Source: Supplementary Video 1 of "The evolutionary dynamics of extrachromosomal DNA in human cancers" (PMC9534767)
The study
The authors combine modelling, FISH image analysis, live imaging and genome editing to study how extrachromosomal DNA (ecDNA; circular, centromere-free DNA carrying amplified oncogenes) is inherited in human cancer cells, and what follows from this for tumour variation and selection.

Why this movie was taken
To follow ecDNA in living cells, complementing counts in fixed cells. The cells are human PC3 prostate cancer cells with a TetO array inserted by CRISPR between MYC and PVT1 on the ecDNA. TetR-GFP binds the array and marks ecDNA (green); histone H2B-SNAP labelled with the JF669 ligand marks chromatin (apparently the magenta channel; the colours are not stated in the caption). No drug treatment is described for this experiment. Single merged panel, confocal (Zeiss LSM880, 40x oil). Z-stacks (0.3 µm steps) were taken every 4 min for up to 16 h; the movie has 42 frames with no printed clock, so the interval between frames shown and whether they are projections are not certain. Scale bar 5 µm.

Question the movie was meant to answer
How is the tagged ecDNA distributed between daughter cells when a cell divides?

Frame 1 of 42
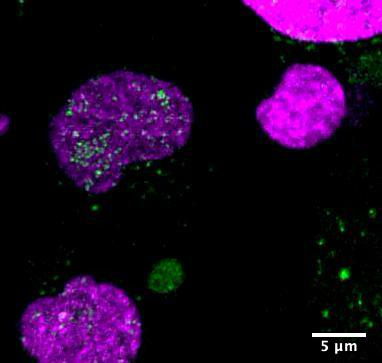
These PC3 cancer cells carry MYC on ecDNA, circular molecules that can be transcribed and replicated like chromosomes but have no centromere. In mitosis, kinetochores attach each pair of sister chromatids to opposite spindle poles, so chromosomes are shared equally. ecDNA cannot make that attachment; work in other cells suggests it reaches the daughters by hitchhiking on mitotic chromosomes, with no mechanism to count copies. The experiment asks whether one division shares the tagged circles evenly or by chance, since chance would make daughters differ in MYC dosage.

The best-labelled cell is in interphase: its H2B-marked chromatin is decondensed and fills a smooth, indented nucleus about 13 µm across, with no individual chromosomes. TetR-GFP marks dozens of foci scattered through this nucleus, denser in one lobe, so ecDNA is already unevenly arranged before division. A focus may be one circle or several close together, so foci are not a copy count. Neighbouring nuclei show few or no clear foci, which could reflect fewer tagged circles, less TetR-GFP or the focal plane.

GFP specks outside nuclei, and a rounded GFP body lacking H2B signal, are probably not chromatin-associated ecDNA; reporter aggregates, vesicles or autofluorescence could explain them. No cell here is visibly in mitosis.

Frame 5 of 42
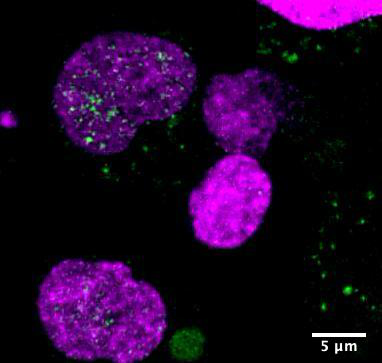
The best-labelled cell is still in interphase, with decondensed chromatin in a smooth, indented nucleus, so its ecDNA is not yet being shared out. Individual TetR-GFP foci shift between frames, but the crowded lobe and a smaller cluster at the opposite end both persist. The circles therefore appear to move locally without mixing across the nucleus; surrounding chromatin or association between circles could restrain them, though this movie cannot tell which.

The neighbouring strongly H2B-labelled nucleus travels about 11 µm and repeatedly loses and regains its indentation. Because other nuclei do not follow that path, this is probably cell migration, with the cytoskeleton pulling on and deforming the nucleus, rather than stage drift. A dimmer nucleus appears beside it and ends up touching it. These are not newly formed daughters: no chromosomes condensed or separated, and the second nucleus emerged gradually while the first stayed whole, probably by moving into the imaged volume.

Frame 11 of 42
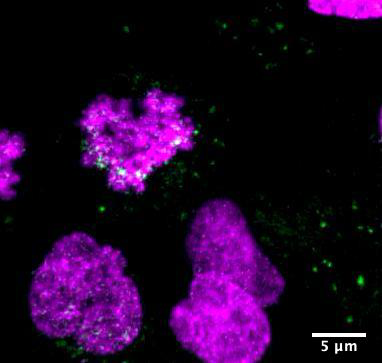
The best-labelled cell has entered mitosis, so its ecDNA must now travel without a nucleus to contain it. Chromatin was still smooth three frames ago; it then condensed into threads within the old nuclear outline (prophase), and one frame later the outline gave way to a knobbly, compact chromosome mass. The nuclear envelope, though unlabelled, probably broke down then. With no metaphase plate yet, this is prometaphase, when spindle microtubules are normally capturing kinetochores.

Most clear TetR-GFP foci stay on or against the chromosomes, which fits hitchhiking but does not reveal the tether. They also shift outward: about a quarter to a third lay within 1 µm of the chromatin edge until prophase, against about two-thirds now, more than the smaller mass alone would give. Similar circles in neuroblastoma cells move to the chromosome periphery at this stage (PMC2518122). Microtubules may push them outward, or they may stay on chromosome arms as centromeres are drawn inward. The crowded lobe persisted into prophase, so groups could be inherited together.

Neighbours fully in view remain in interphase, but a partly visible cell at the field edge shows lumpy, condensed chromatin before this cell's prophase and is probably mitotic too.

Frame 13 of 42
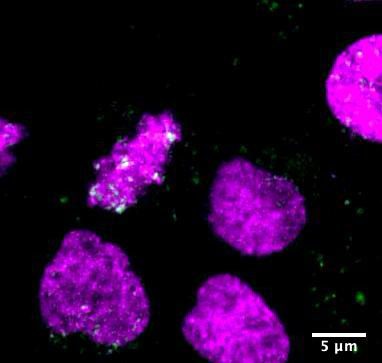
The dividing cell has aligned its chromosomes: one frame after the broad prometaphase mass, the H2B-marked chromatin is a bar about 11 µm long, and it holds that form in the next frame. This is probably a metaphase plate seen near edge-on, with kinetochores under balanced pull from both poles. No chromatid separation is visible.

TetR-GFP foci were carried into the plate and remain on it, strengthening the case that ecDNA associates with mitotic chromosomes. Separately resolved foci fall from about 60 to just over 30 while their summed signal changes little, so circles have probably bunched together or now overlap in the compact plate rather than being lost. The clumps sit mostly at the plate's ends and along its faces, with more at one end. That bias does not predict unequal inheritance, because the poles should pull across the plate's short axis; what matters is which sister chromatid, if either, each circle follows.

The partly visible edge cell still has condensed, knobbly chromatin. The touching interphase nuclei have separated whole, supporting independent cells.

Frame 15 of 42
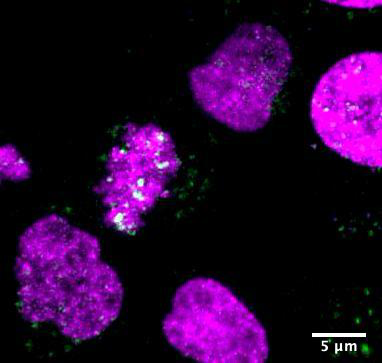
The cell is still holding its sister chromatids together, and its spindle has probably turned. The metaphase plate swings by roughly 25° in one frame, then looks broader (about 6 µm instead of 4-5 µm) at similar length. In other cells, cortical dynein pulling on astral microtubules rotates the spindle; here the broadening probably means the plate has also tilted toward face-on view, although looser chromosome alignment is possible. No gap divides the H2B signal, so anaphase is not evident.

Bright TetR-GFP clumps stay with the chromatin as it turns, as attached ecDNA should. They now also lie across the middle of the mass, so the earlier bias toward ends and faces may have depended partly on viewing angle. Fainter GFP specks beside the plate lack H2B signal; similar specks surround interphase nuclei, so they are weak evidence for detached circles.

Nearby, an interphase nucleus moves about 12 µm past the dividing cell and becomes indented, consistent with migration.

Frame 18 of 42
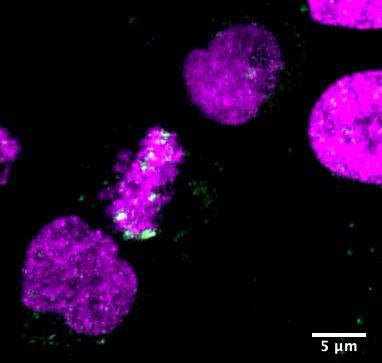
The cell is still in metaphase: the H2B-marked plate rocks and changes outline, but no gap separates the chromatids. Chromatin jutting from one flank merges back by this frame, and the main bar narrows again to about 5 µm, while dimmer chromatin still protrudes from the other flank. These may be chromosome arms or chromosomes still aligning; in other cells, even one unattached kinetochore keeps the spindle checkpoint active and delays anaphase. The renewed narrowing fits either a changing tilt or tighter alignment.

TetR-GFP clumps remain on the plate, but several now gather along one end, where the brightest overlap little with H2B. This ecDNA probably sits on the chromosome mass's outer surface, held to arms rather than embedded among them. The clumps rearrange between frames without visibly leaving, so attachment appears to allow local movement. If clumps stay together, each could pass to one daughter as a block, increasing inequality.

The indented nucleus that migrated past the dividing cell remains nearby; another interphase neighbour, the one it earlier touched, leaves view.

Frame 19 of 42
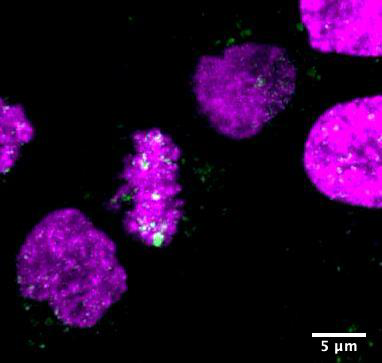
The dividing cell is still in metaphase, and its spindle is probably still turning. The H2B-marked plate swings by just over 20° in one frame yet stays roughly 11 µm long and 5 µm wide, with no gap to indicate sister-chromatid separation. Neighbouring nuclei shift together as if the whole field turned about 8° the other way (probably image alignment or sample movement, not migration), so the plate's own rotation may be nearer 30°. Chromatin still protrudes from one flank, leaving unfinished alignment possible.

TetR-GFP clumps turn with the plate, further supporting attachment to chromosomes. At the ecDNA-rich end, several separate clumps become one dominant clump with smaller foci beside it; the circles may have gathered, or the turn may have lined them up in view. A GFP focus now lies against the protruding chromatin, perhaps ecDNA carried on a poorly aligned chromosome.

More of the edge cell is visible, and its lobed, condensed chromatin carries foci, supporting the view that it is also mitotic.

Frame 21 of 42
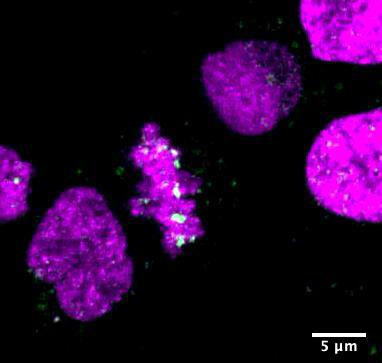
The cell is still holding its sister chromatids together in metaphase, while a few chromosomes may still be struggling to align. The main H2B-marked plate narrows from about 5 to 3-4 µm and lengthens to about 12.5 µm, fitting tighter alignment or a turn toward edge-on view. Yet the flank protrusion persists: it briefly looks almost separate from the plate, then rejoins as a stubby arm, while chromatin now also juts from the opposite face. Incomplete alignment could be keeping the spindle checkpoint active, although long chromosome arms would look similar.

TetR-GFP foci sit on the rejoined protrusion, so ecDNA is probably riding on those chromosomes too. The dominant end clump gives way to several bright clumps spaced along the plate, some at one edge and others nearer its midline. The gathering I noted before was therefore temporary or a viewing effect, which weakens the idea of inheritance as one large block. No bright clump visibly leaves the chromatin.

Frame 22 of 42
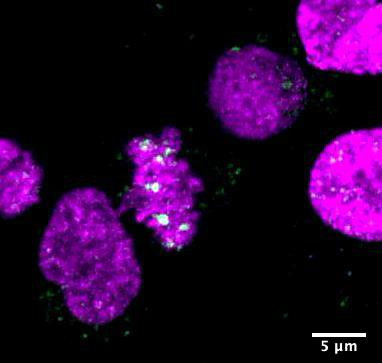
The cell is still in metaphase, with no gap between sister chromatids, and its plate has probably rolled partly about its long axis. The H2B-marked chromatin broadens from 3-4 to about 5 µm and shortens slightly, while the TetR-GFP clumps, which lay toward one face, now lie across the middle and toward the opposite face. They remain spaced along the plate in a similar order, so ecDNA seems to be carried with the chromosomes rather than reshuffling independently. Looser chromosome alignment could also broaden the plate, so its width alone does not show how well the chromosomes are aligned.

One end of the plate now looks forked, and the flank protrusion is a fainter strand without a clear bright focus. Some of its chromatin may have joined the plate or turned out of view. If frames are 4 min apart, the plate has persisted for about 40 min, compatible with a checkpoint delay but not proof of one.

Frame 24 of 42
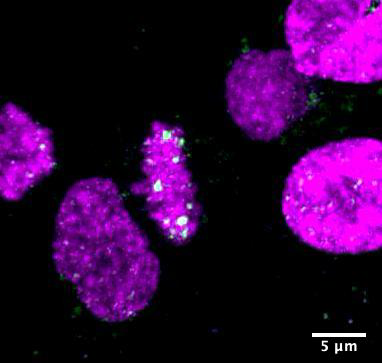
The cell is still in metaphase, but its chromosomes now form a more compact plate. The H2B-marked mass narrows from about 5 to 4 µm at similar length, mostly in the last frame; its forked end closes, and the flank protrusion ends as a stub about 1.5 µm long. Straggling chromosomes may be joining the plate, but renewed roll toward edge-on view would also narrow it, and earlier narrowing reversed. With no gap between sister chromatids, the spindle checkpoint may still be unsatisfied; at 4 min per frame the plate has lasted about 48 min.

One bright TetR-GFP clump stays on the flank near the base of the protrusion throughout, while clumps at one end briefly look strung together, then resolve into a dominant focus and smaller ones. Over these two frames ecDNA thus keeps its approximate place along the plate, as tethering to particular chromosomes would predict.

More of the edge cell shows knobbly chromatin with clear foci around a dimmer centre, possibly a tilted prometaphase ring.

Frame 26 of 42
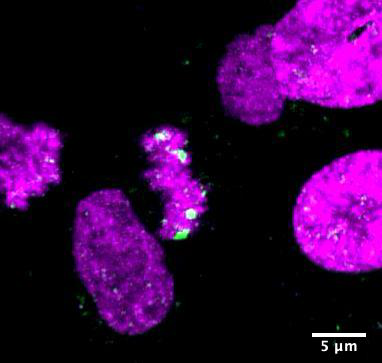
The cell is still in metaphase, but its chromosomes are not locked into a flat plate. The H2B-marked mass first becomes ragged along one flank, then bends into a shallow S, about 10.5 µm long with a waist near 3 µm. Chromosomes shifting along the spindle, or the plate twisting relative to our view, could bend it; no continuous gap shows sister chromatids separating. The flank stub is now hard to distinguish from other short bumps, so its chromatin may have joined the plate or turned away.

A TetR-GFP clump emerges at one end and becomes an elongated patch of about 1.5 µm with little H2B overlap, suggesting ecDNA gathered on the outer surface, still touching chromosomes. The bright clump near the stub's base is no longer recognisable there: clumps remain chromosome-associated, but their positions shift or turn out of view over longer than a frame or two.

The edge cell remains condensed and its outline is more lobed, consistent with ongoing mitosis.

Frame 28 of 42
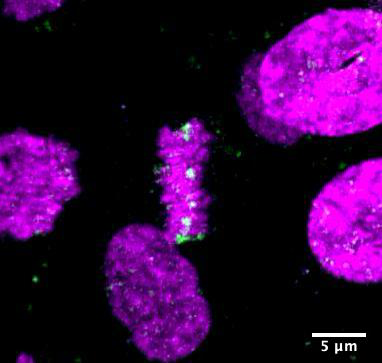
The cell is still in metaphase, and its chromosomes have returned to a straighter plate. The S-shaped bend is largely gone one frame later, and the H2B-marked bar is now about 11.5 µm long and 4-5 µm wide. Such a quick reversal fits chromosomes oscillating under spindle forces, or a change in tilt. No gap separates sister chromatids; at 4 min per frame the plate has lasted about 64 min.

Several TetR-GFP clumps now lie near the plate's midline, favouring neither pole in this view, so their eventual daughter cannot be predicted. The compact end patch spreads over two frames into a row of foci about 2.5 µm across the plate's edge. It therefore probably held several ecDNA clusters, which could still be split between daughters. Fainter foci beside one flank overlap little with H2B and may be loosely attached.

The edge cell's scalloped chromatin, with a small dark gap, remains consistent with a tilted mitotic ring or plate. The dim interphase nucleus slides largely behind its brighter neighbour, so these cells probably overlap in depth.

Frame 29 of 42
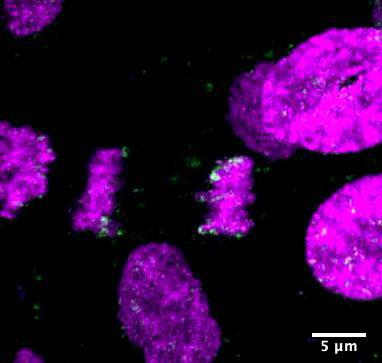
The cell has entered anaphase: the single plate is now two H2B-marked chromosome sets about 12 µm apart, with no obvious chromatin bridge or straggler between them. The spindle checkpoint must have been satisfied, after which separase normally cuts cohesin and lets microtubules pull the sister chromatids apart. The switch took no more than one frame, after a plate lasting roughly 64 min if frames are 4 min apart.

Both sets carry TetR-GFP foci, so ecDNA has been divided without centromeres. The clearest clumps lie on the faces and corners pointing toward the other set, some on short trailing projections. Centromeres lead in anaphase and arms trail, so this fits ecDNA hitchhiking on chromosome arms. One set appears to hold more signal, hinting at unequal inheritance, but depth and clumping prevent a count. Faint GFP specks between the sets could be lagging ecDNA or the background seen earlier.

Foci at matching ends of both sets suggest that the earlier end row was split, though the clumps cannot be traced individually. The edge cell remains condensed.

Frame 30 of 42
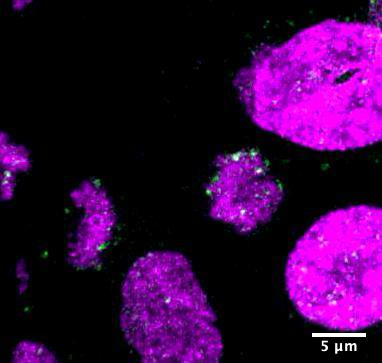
The dividing cell is pulling its chromosome sets further apart, in late anaphase or early telophase: their centres are now about 14 µm apart, up from 12, with no chromatin bridge between them. One set curves into a crescent that opens away from its sister. This fits centromeres being drawn around a spindle pole while arms trail. The other now looks like a rounded, scalloped rosette about 7-8 µm across, probably because it has tilted toward face-on view. Both remain knobbly, so decondensation is not evident.

TetR-GFP foci remain with both sets, along the crescent's trailing face and ends and mostly around the rosette's rim. The tilt makes leading and trailing sides hard to tell apart in the rosette, which still appears richer in ecDNA; differing orientations prevent a fair count. The specks between the sets have largely gone, with no visible trail of lagging ecDNA, so they were probably background or have left the imaged plane.

The edge cell's chromatin is smaller and more irregular, but anaphase cannot be distinguished from movement out of view.

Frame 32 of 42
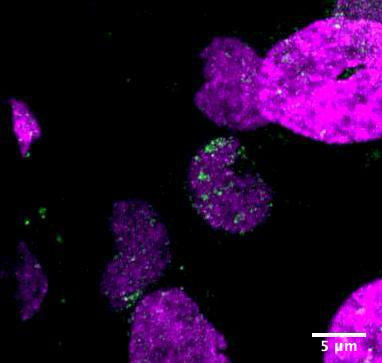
The daughters are rebuilding nuclei, in telophase or very early G1. Within one frame, the knobbly chromosome sets become smoother and dimmer with H2B, then broaden to roughly 8 × 9 and 6 × 10 µm, as expected when chromosomes decondense and nuclear envelopes reform. Both nuclei have notches facing away from their sister, probably because chromosomes curved around the spindle poles. Their centres are about 14 µm apart at first, then about 11 µm; daughters may be respreading after cytokinesis, although the membrane is unlabelled.

Most clear TetR-GFP foci lie within or against the new nuclei, so hitchhiking has probably brought ecDNA into both. The former rosette holds several clumps plus many small foci, whereas its sister has one main cluster at one end and sparse foci elsewhere. This strengthens the case for unequal inheritance, but foci visibility changes between frames, so it is not a copy count.

The edge cell briefly shows parallel, finger-like chromatin, possibly anaphase arms, before most leaves view.

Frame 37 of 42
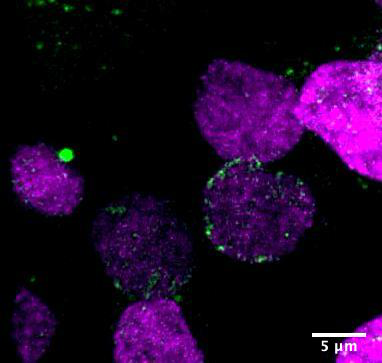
The daughters are now expanding their nuclei in early G1. Both grow to about 10 µm across and become round: the ecDNA-poorer nucleus loses its notch first, while its sister stays heart-shaped for two frames before filling in. H2B dims in the richer nucleus while its total stays similar, so chromatin spreading, not bleaching, probably explains this. Their centres stay about 11 µm apart.

Most bright TetR-GFP foci in the richer daughter now line its rim, especially around the closed notch, and its compact clumps give way to finer foci; fainter foci dot the interior. Circles carried on the chromosome mass's outside may have been left under the new envelope. In neuroblastoma cells, similar circles stay on the chromosome periphery through telophase, then move inward (PMC2518122).

The sister shows streaky foci at one end and a small patch opposite. It carries only about a third to half of its sister's focal signal, a gap usually larger than their H2B difference, so unequal inheritance remains probable.

A bean-shaped chromatin mass re-enters at the field edge and rounds up as it dims, probably a daughter of the edge cell also entering G1. A bright GFP body beside it lacks H2B, so is probably an aggregate.

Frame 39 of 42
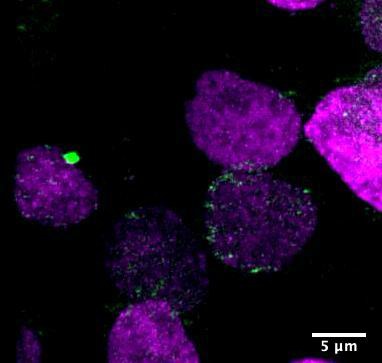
The daughters have settled into early G1, and their nuclei have nearly stopped expanding. Both stay round and about 10 µm across with diffuse H2B, roughly 40 min after anaphase if frames are 4 min apart. Their centres move slightly closer, from about 11 to 10 µm, until the nuclei almost touch, probably as the cells spread and shift.

The richer daughter keeps most bright TetR-GFP foci along its rim: about four-fifths or more lie in the outer micrometre, which covers only about two-fifths of the nucleus's area. Their number and summed signal change little, so neither loosening nor bleaching is evident. The sister's streaky foci become compact clumps, then mostly small scattered specks, with no such rim.

EcDNA therefore appears to stay near the nuclear periphery in one daughter. Overlapping nuclei in this movie are visible together, so the view probably combines depths; foci on the upper and lower surfaces would then appear over the middle, and the true shell could be fuller than the ring suggests. Overlapping neighbours make some edge foci hard to assign. The daughters still differ roughly threefold in focal signal, more than in H2B, but this is not a copy count.

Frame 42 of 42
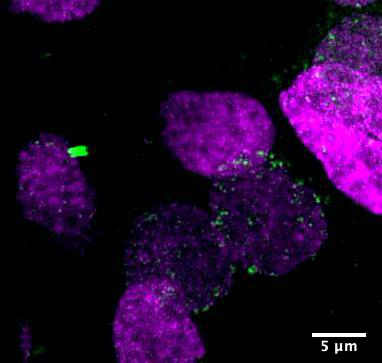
The daughters are still in early G1, about 52 min after anaphase if frames are 4 min apart. Their round nuclei keep diffuse H2B and a width near 10 µm, while their centres close from about 10 to 9 µm and their edges meet, probably as the cells spread among crowded neighbours.

In the richer daughter, the brighter TetR-GFP foci still favour the rim, but others dot the interior, and some sharpen again. Its foci also show over an adjoining nucleus, as expected where stacked cells are viewed together.

The sister carries scattered foci plus small groups along its edge, with perhaps a third to half of the richer daughter's focal signal. Its H2B is dimmer too, so some faint foci may be missed. Both daughters therefore inherited ecDNA without centromeres, probably by hitchhiking, and probably unequally. Random sharing predicts such MYC-dosage differences, but one uncounted division cannot establish randomness.

The edge cell's probable daughter keeps enlarging, with diffuse H2B and only small foci, so a second division here has also probably reached G1.

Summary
EcDNA has no centromere, so kinetochores cannot share it between daughters as they do chromosomes. In this PC3 cell, TetR-GFP-marked ecDNA instead stayed with the chromosomes throughout mitosis, as hitchhiking predicts. Times assume 4 min per frame.

The cell began in interphase, with ecDNA scattered through the nucleus and crowded in one lobe. Chromatin condensed into threads at about 32 min (frame 9), ecDNA shifted toward the edge of the chromosome mass, and a metaphase plate formed at about 44 min (frame 12). The plate lasted about 64 min, rocking, tilting and bending while ecDNA clumps moved with it and rearranged locally. Anaphase appeared at about 112 min (frame 29), presumably after the spindle checkpoint was satisfied; both chromosome sets carried ecDNA, largely on faces or rims suggesting trailing arms. Nuclei re-formed by about 124 min (frame 32), then expanded and rounded. At about 164 min (frame 42) both early G1 daughters contained foci, the brighter ones mostly at the rim in the richer daughter. A second, partly visible cell was condensed from about frame 8, showed anaphase-like arms at frame 31, and probably left one daughter nucleus in view.

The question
The movie answers this partly. It shows clearly that both daughters receive tagged ecDNA and that most bright clumps travel with chromosomes: on the plate (frames 12-28), on both separating sets (frames 29-30) and in both new nuclei (frames 32-42). No trail of ecDNA was visibly left between the sets at frame 30.

Sharing was probably unequal: one daughter held about two to four times the focal GFP signal from anaphase onward, usually a bigger gap than in H2B (about 1.4 to 2.5 times). However, foci are not copy counts, the sets tilted differently, nuclei overlapped, and the dimmer daughter may hide faint foci. Counts in neuroblastoma divisions fit near-binomial sharing (PMC2518122). One uncounted division fits random segregation but cannot establish it, nor can the movie show what tethers ecDNA to chromosomes.

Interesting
EcDNA favoured the outside of the chromosome mass from prometaphase, as in neuroblastoma (PMC2518122), then the richer daughter's nuclear rim, though not clearly the poorer daughter's. Riding on chromosome arms could place it beneath the new envelope and perhaps affect MYC transcription. Moderately sure. Test: track foci in 3D with centromere and lamin markers, alongside nascent MYC RNA.

About 65-90 foci were resolved in interphase, about 25-35 in metaphase and roughly 55-80 across both daughters, while total focal signal changed little into metaphase. Circles therefore probably bunch in mitosis and disperse again, though overlap in the compact plate adds to this. Clumps inherited together would make daughters more unequal than independent circles would; in neuroblastoma, non-binomial sharing occurred in cells with many, clustered circles (PMC2518122). Block inheritance here is a guess, since the end row apparently split. Test: count copies in paired daughters, compare the variance with a binomial model, and disrupt clustering.

Metaphase lasted about 64 min, with chromatin protruding from the plate and some carrying foci. Misaligned chromosomes may have delayed anaphase, but the edge cell also stayed condensed for about 90 min, so a shared cause such as light damage, the tags or normal PC3 timing is at least as likely. Low confidence. Test: image kinetochores and Mad2 at lower light dose, comparing cells with and without ecDNA or its tag.

